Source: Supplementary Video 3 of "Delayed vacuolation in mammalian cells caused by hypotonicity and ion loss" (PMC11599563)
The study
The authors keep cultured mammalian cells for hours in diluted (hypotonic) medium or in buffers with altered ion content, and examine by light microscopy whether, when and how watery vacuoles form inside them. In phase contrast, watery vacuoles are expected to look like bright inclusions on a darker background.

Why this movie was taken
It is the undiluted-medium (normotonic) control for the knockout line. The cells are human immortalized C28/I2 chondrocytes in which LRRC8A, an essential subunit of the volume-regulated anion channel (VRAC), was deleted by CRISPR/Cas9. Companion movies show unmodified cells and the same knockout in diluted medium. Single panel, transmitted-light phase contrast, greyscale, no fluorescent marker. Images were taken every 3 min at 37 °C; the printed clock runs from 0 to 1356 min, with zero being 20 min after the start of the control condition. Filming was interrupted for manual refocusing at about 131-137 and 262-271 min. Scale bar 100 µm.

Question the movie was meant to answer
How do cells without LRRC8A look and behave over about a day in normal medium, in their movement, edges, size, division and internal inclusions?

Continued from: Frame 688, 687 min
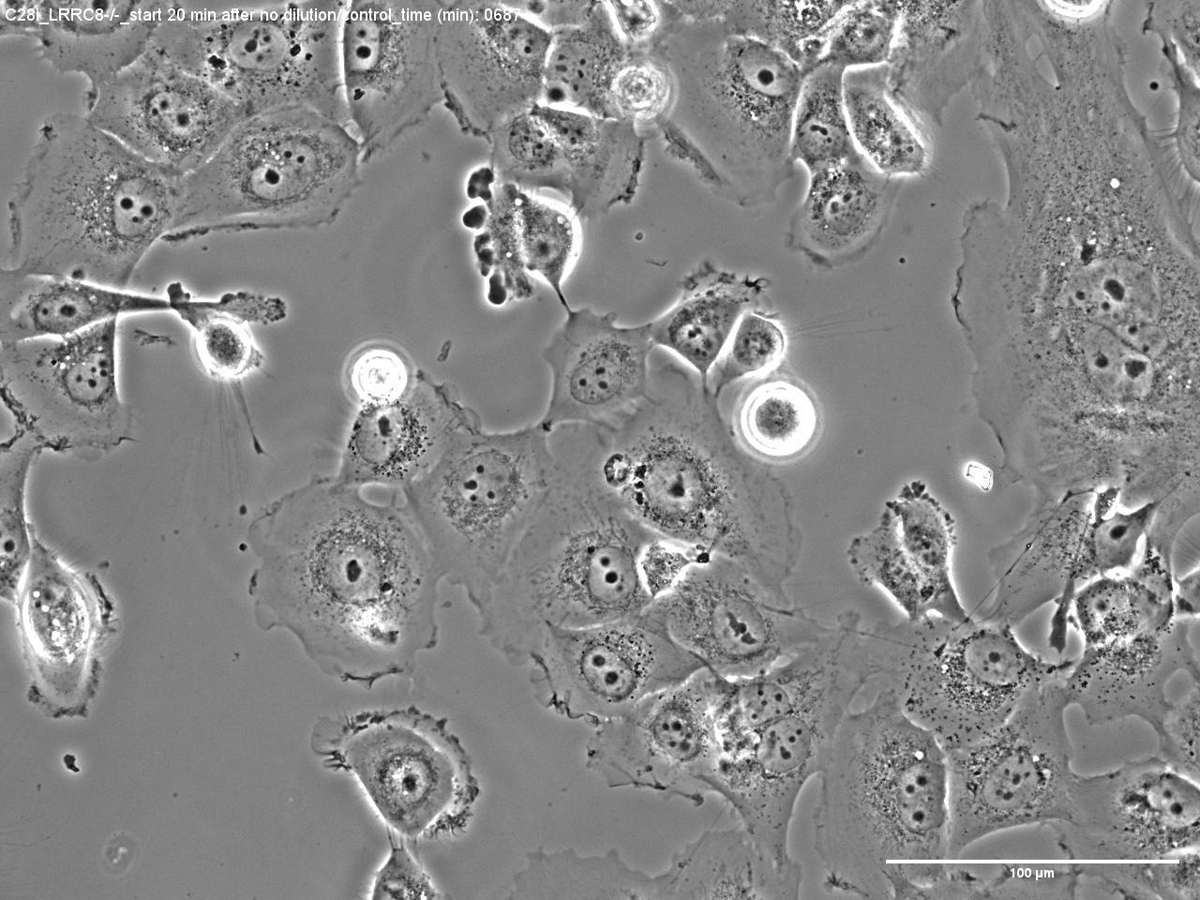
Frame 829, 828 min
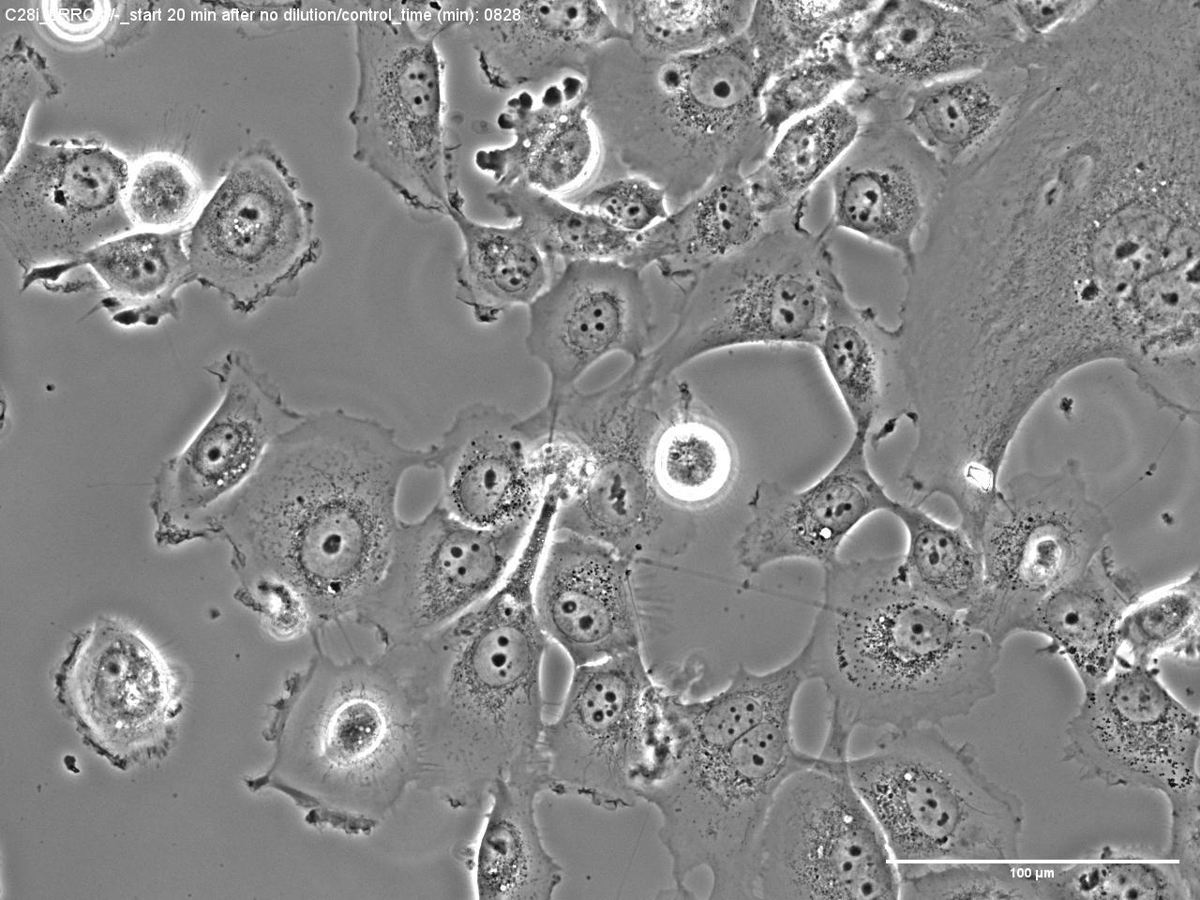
The knockout cells keep cycling through division and crawling. The central sphere cleaves by 710 min, about half an hour after rounding; its daughters flatten by 758, then put out ruffled lamellae. By 828 the spread cell with dark bodies beside its nucleus has rounded, leaving a wide gap edged by fine fibres. An upper-left cell is also newly spherical; both are probably mitotic.

The long-uncleaved sphere becomes mottled and by 828 is an irregular mass between cells, probably dying, though late spreading is not excluded. The escaped small cell spreads and settles beneath the upper-left group. One of the left-hand cells below it, holding bright droplets, crawls away instead from about 778 min and joins the disc-shaped cell. The cell with thick, dark protrusions re-forms them on one side after another, suggesting unstable polarity, while keeping bright inclusions of 2–3 µm.

The binucleate cell advances leftward by roughly 25 µm while its lower flank retracts into a taut arc. Bright ovals mark two nuclear regions, probably thickened cell bodies, though a vacuole remains possible in the right-hand cell. Large watery vacuoles are not widespread.

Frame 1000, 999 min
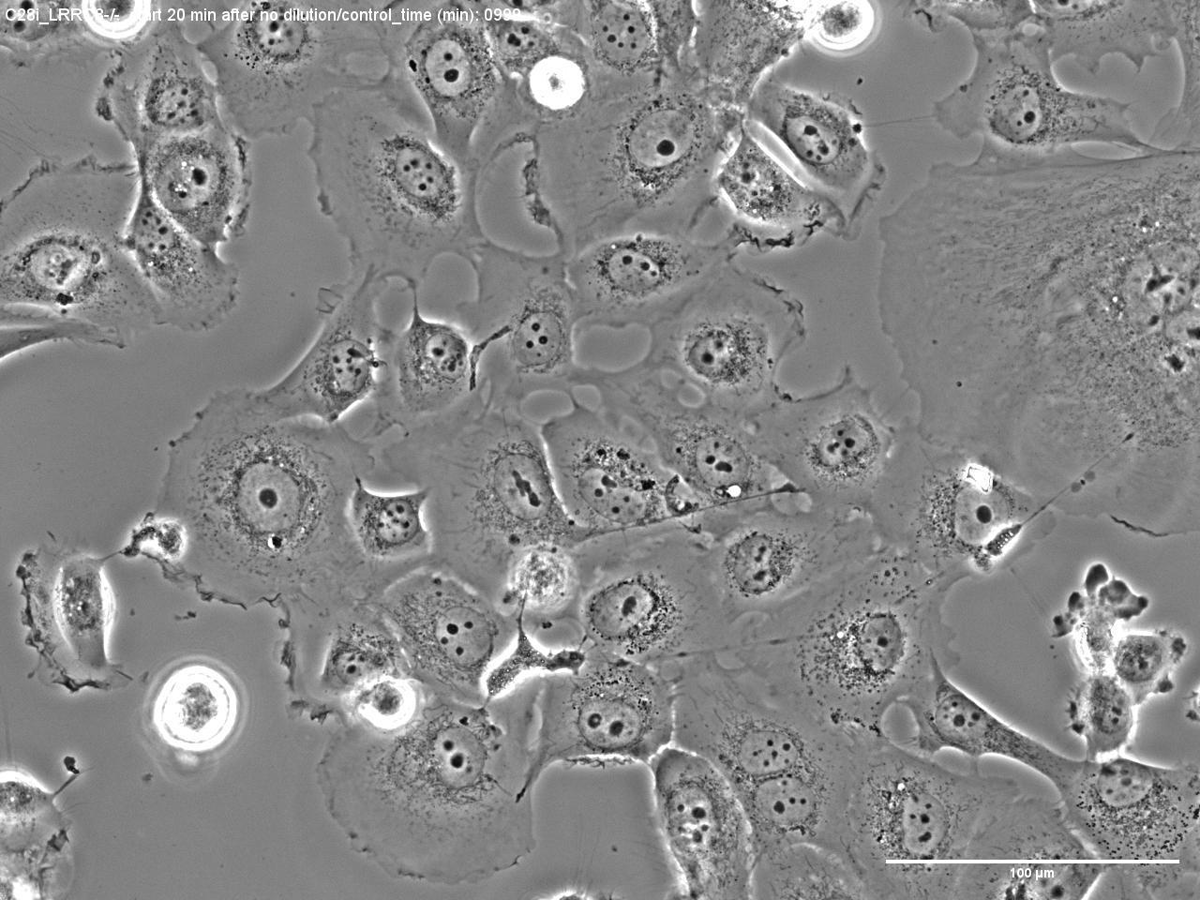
The knockout cells convert three suspected mitoses into progeny. The central sphere cleaves at about 846 min and the upper-left sphere is also two cells by 856; both pairs are flattening by 885. The cell domed beside the disc-shaped cell withdraws its lamella by 888, is a sphere by about 900, furrows at 921 and is two by 924. One daughter ruffles by 933 and flattens while its partner is still round on a neighbour at 999, so sisters can recover at very different speeds. New daughters and neighbours crawl into the wide central gap, closing it into a nearly continuous sheet.

The cell with thick protrusions is a sphere from about 912 min, without visible cleavage, and between 972 and 984 abruptly becomes smaller and intensely refractile. It may be dying, though loosening is possible. The far-left cell partly rounds, respreads by 970, then is spherical from 978. The irregular mass never spreads, favouring death.

The binucleate cell refills its retracted lower arc while withdrawing its upper-left flank. The left migrating cell shows bright inclusions of about 2–3 µm at 856–885, less obvious later; large watery vacuoles remain unproven.

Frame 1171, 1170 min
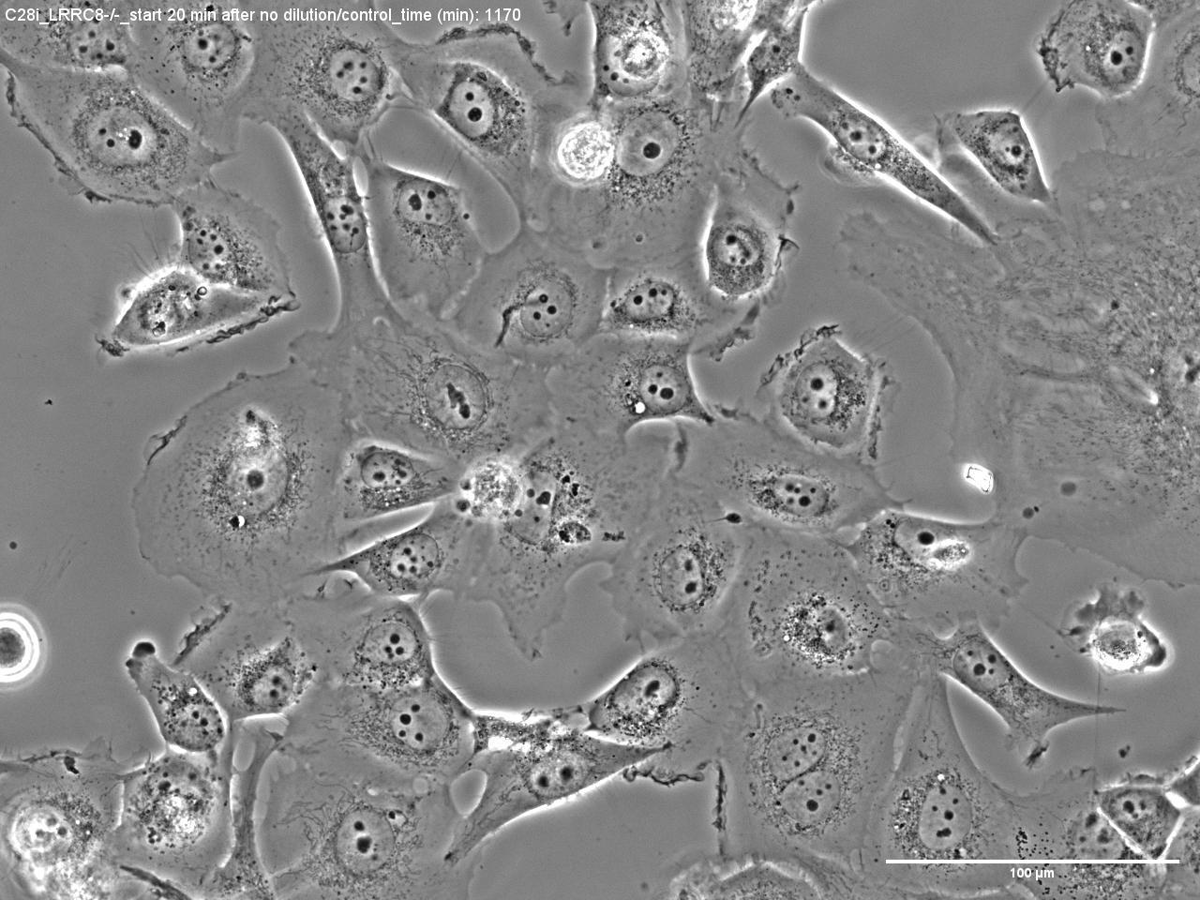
The knockout cells divide, migrate and handle refractile remnants. The far-left sphere becomes two unequal lobes by 1028 min, both ruffling by 1056 and flattening by 1113, probably an asymmetrically sized division. The larger one later shows clustered bright inclusions. The last round daughter below the disc-shaped cell is also flat by 1028.

The small refractile body at the disc-shaped cell's edge passes onto its lamella by 1028 min and reaches the nucleus by 1170. Rearward actin flow probably carries it, on the surface or after engulfment. The bright patch in a right-hand cell likewise shifts from its margin to beside the nucleus, so such bodies need not be watery vacuoles.

The intensely refractile upper sphere turns mottled by 1113 without cleaving, favouring death. Upper central cells crawl away, one stretching a long tail at 1056, and the sheet reopens.

The binucleate cell's nuclei leave view by 1084 and its lamella wrinkles, probably under contraction. Widespread large watery vacuoles remain absent.

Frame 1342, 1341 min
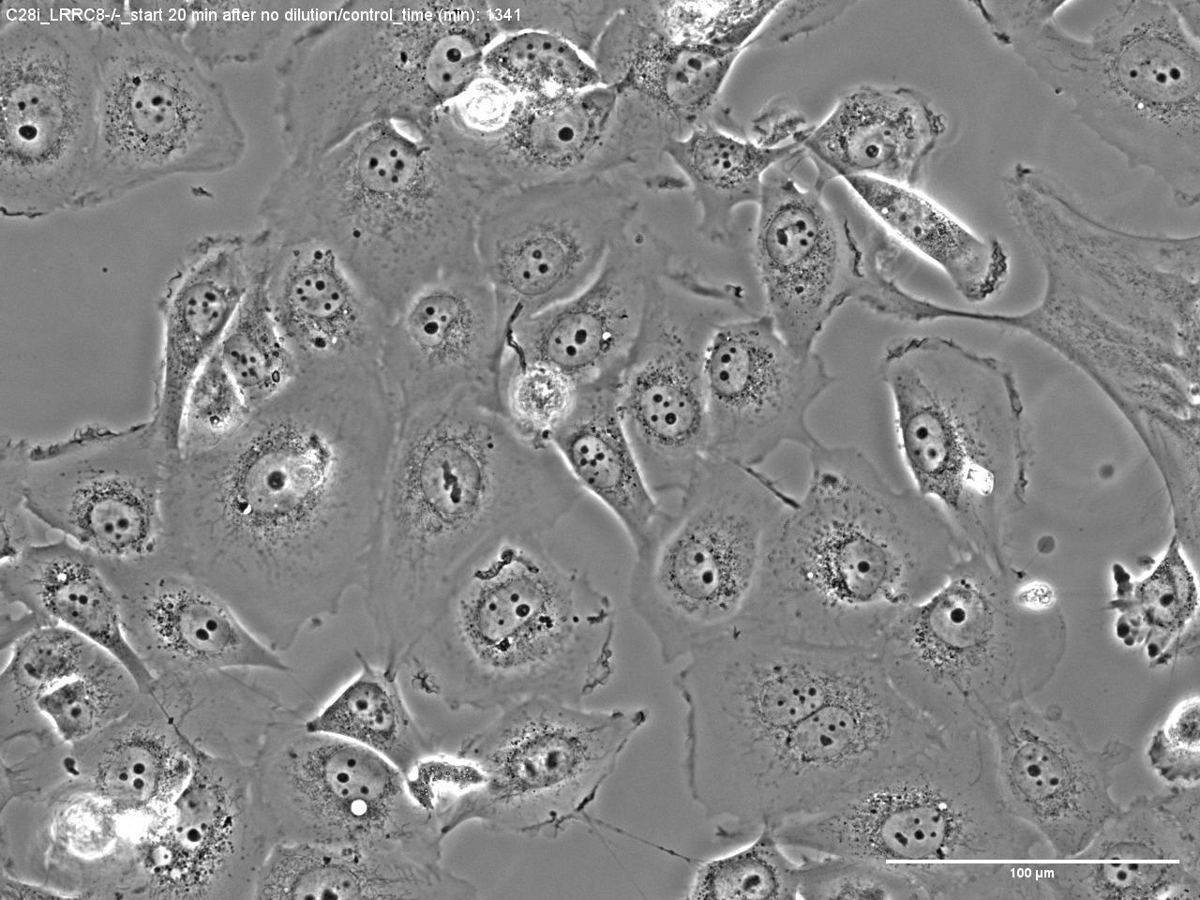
The knockout cells are still dividing and crawling after more than 22 hours. The bright cell beside the disc-shaped cell contracts by 1198 min, is a sphere by 1227 and is cleaving by about 1251-1256. The daughters stay round until 1312, then flatten by 1341. The upper central cells spread again, closing the reopened sheet by about 1284.

The two mottled spheres never cleave. They are displaced by tens of micrometres along with neighbouring cells, as expected of dead remnants carried by living ones. The right-hand cell's bright patch leaves its nucleus and reaches the margin by 1312, so it was probably a surface-borne remnant rather than a vacuole. Another cell crawls onto a stationary bright particle by 1341. At the right edge a cell stays rimmed by dark, globular protrusions, probably blebs, throughout.

The binucleate cell's lamella retracts into taut arcs and a long tail, probably as contraction outlasts a few adhesions.

A round bright inclusion of about 5 µm is present in a lower-left cell from about 1320 min, and its neighbour holds several smaller ones. These could be isolated vacuoles, but widespread watery vacuolation remains absent.

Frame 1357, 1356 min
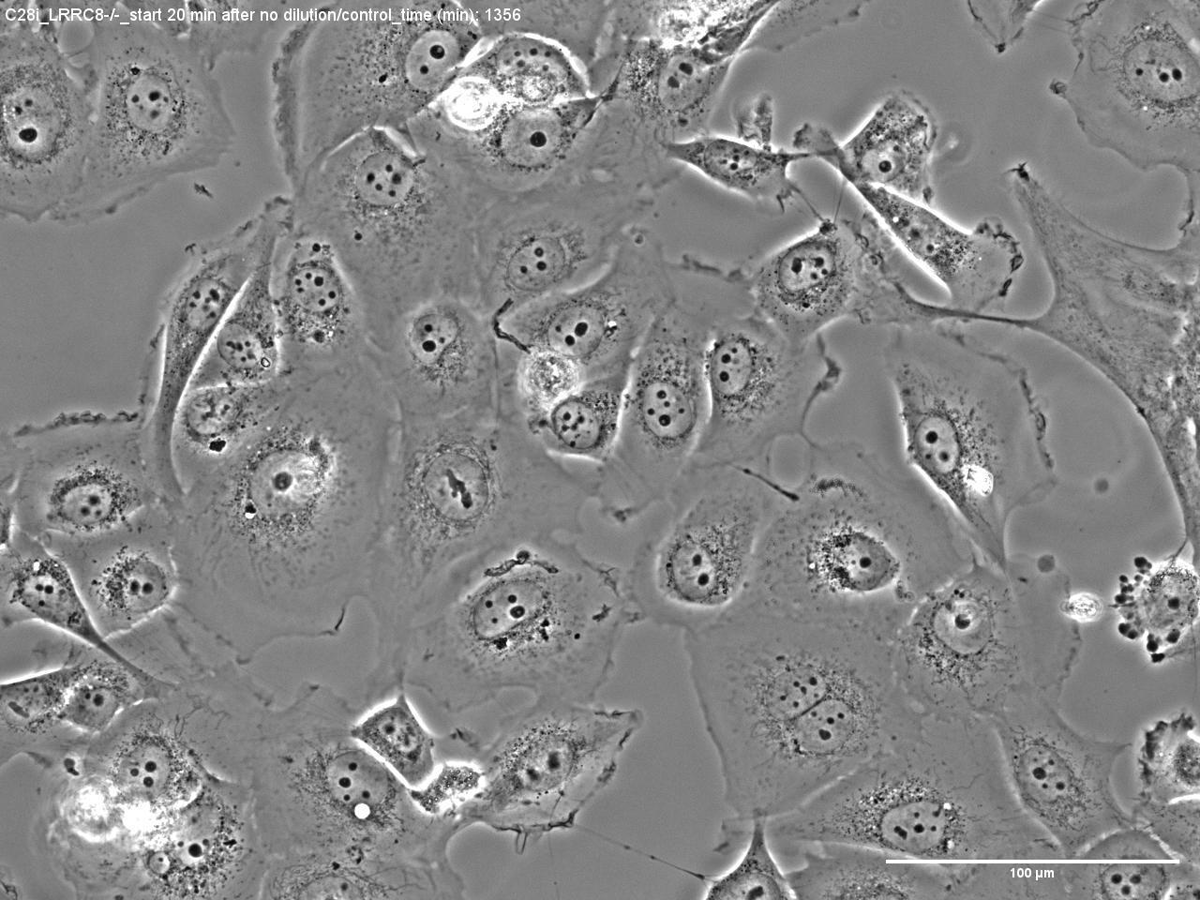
The knockout cells end the day still crawling and contracting. Below the mottled central remnant, a spindle-shaped cell recoils its tail by about 25 µm between 1344 and 1347 min and becomes compact, opening a gap. Such speed suggests adhesions let go under actomyosin tension; a lower-left cell also loses its tail.

At the right edge, the cell rimmed by dark, globular protrusions keeps re-forming them while its outline stays near 1,100 µm². These are probably blebs, where cortical pressure pushes cytoplasm outward, rather than watery vacuoles; a steady area gives no sign of swelling or collapse. The refractile cell below it flattens behind broad ruffles.

The bright particle stays within about 1 µm of its place while the overlying cell shifts a few micrometres, so it is fixed to the substrate rather than carried or engulfed.

The roughly 5 µm inclusion keeps its size, so it is not growing over these 15 minutes, though lipid remains possible. Without imposed swelling, LRRC8A loss has not prevented division or crawling here, nor produced widespread large watery vacuoles.

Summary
C28/I2 chondrocytes crawl by pushing out actin-driven lamellae, anchoring them and pulling in their rear. In normal medium, pumps and other transporters can presumably hold cell volume without VRAC, since water has little net drive to enter. The knockout cells began as sparse spread cells among rounded ones (0 min). They ruffled, exchanged neighbours and crawled, one at about 0.7 µm/min by 201 min. Droplets of 2-3 µm formed behind ruffles and moved beside the nucleus (9-21, 384-396 and 438-447 min), fitting macropinocytosis. A dumbbell-shaped body lost its waist by 32 min and flattened into a very large, apparently binucleate cell that repeatedly shifted its edges. Divisions were clear from about 225 min and continued to 1256 min. Rounding to cleavage took about 20-30 minutes, whereas daughters needed roughly 10 to 75 minutes to begin recovering or flattening. Several spheres never cleaved, and two turned mottled and probably died. By 1356 min division, plus probably immigration, had produced a patchy, nearly continuous sheet, still crawling. Widespread large watery vacuoles never formed.

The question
The movie answers this clearly for movement, edges and division, but only partly for size and inclusions. Knockout cells kept ruffled lamellae and crawled throughout (201, 468, 687, 1356 min), and divided repeatedly (225, 292, 480, 710 and 1256 min), in line with LRRC8A knockouts of other cell lines that grow and migrate normally (PMC6600467). Most spread cells showed no obvious sustained swelling, but spread area is not volume, and the giant cell is one exception. Small bright inclusions came and went, with roughly 10 to 70 round ones per field and no steady rise; the same count in unmodified cells in diluted medium climbs from about 60 to about 200. Larger candidates were few: droplets up to 5.5 µm in the giant cell (213, 273 min), bodies of 3-7 µm in a left-hand cell (619 min), one of 5 µm (1341 min), and a pale oval about 20 µm long in the giant cell that shrank away (531-576 min), either a vacuole or a closing hole in its lamella. Phase contrast cannot separate macropinosomes, lipid and vacuoles once formed. This one film cannot show whether LRRC8A loss changes rates or responses to dilution.

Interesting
1. The giant cell held two nuclei by 60 min. Failed cytokinesis is possible (dumbbell at 0-32 min), but confidence is low: the nucleoli were already large, and a separate rounded cell apparently emerged from the same dome (60-102 min), so the dumbbell may have been two adhering cells, one already binucleate. Another cell at 1356 min also seems to hold two nuclei. Tracking labelled chromatin and membrane in knockout, parental and rescued cells would test cause and frequency.

2. Several cells form thick, dark, globular protrusions, some just after division (282, 468, 645-687 and 1200-1356 min). These may be blebs from high cortical tension; one such cell crawled for hours before rounding by 912 min and probably dying by 984. Confidence is moderate that they are blebs, low that LRRC8A matters. Imaging actin and membrane with myosin inhibition, a death marker and parental controls would help.

3. Bright inclusions have at least two origins: droplets born at ruffles, and refractile bodies moved between margin and nucleus (1028–1312 min), which are probably remnants on or in living cells. Confidence is fairly high for both movements, low for what the bodies contain. Lipid dye, fluid-phase dextran and a membrane label in confocal stacks would separate lipid droplets, macropinosomes, engulfed debris and surface debris.

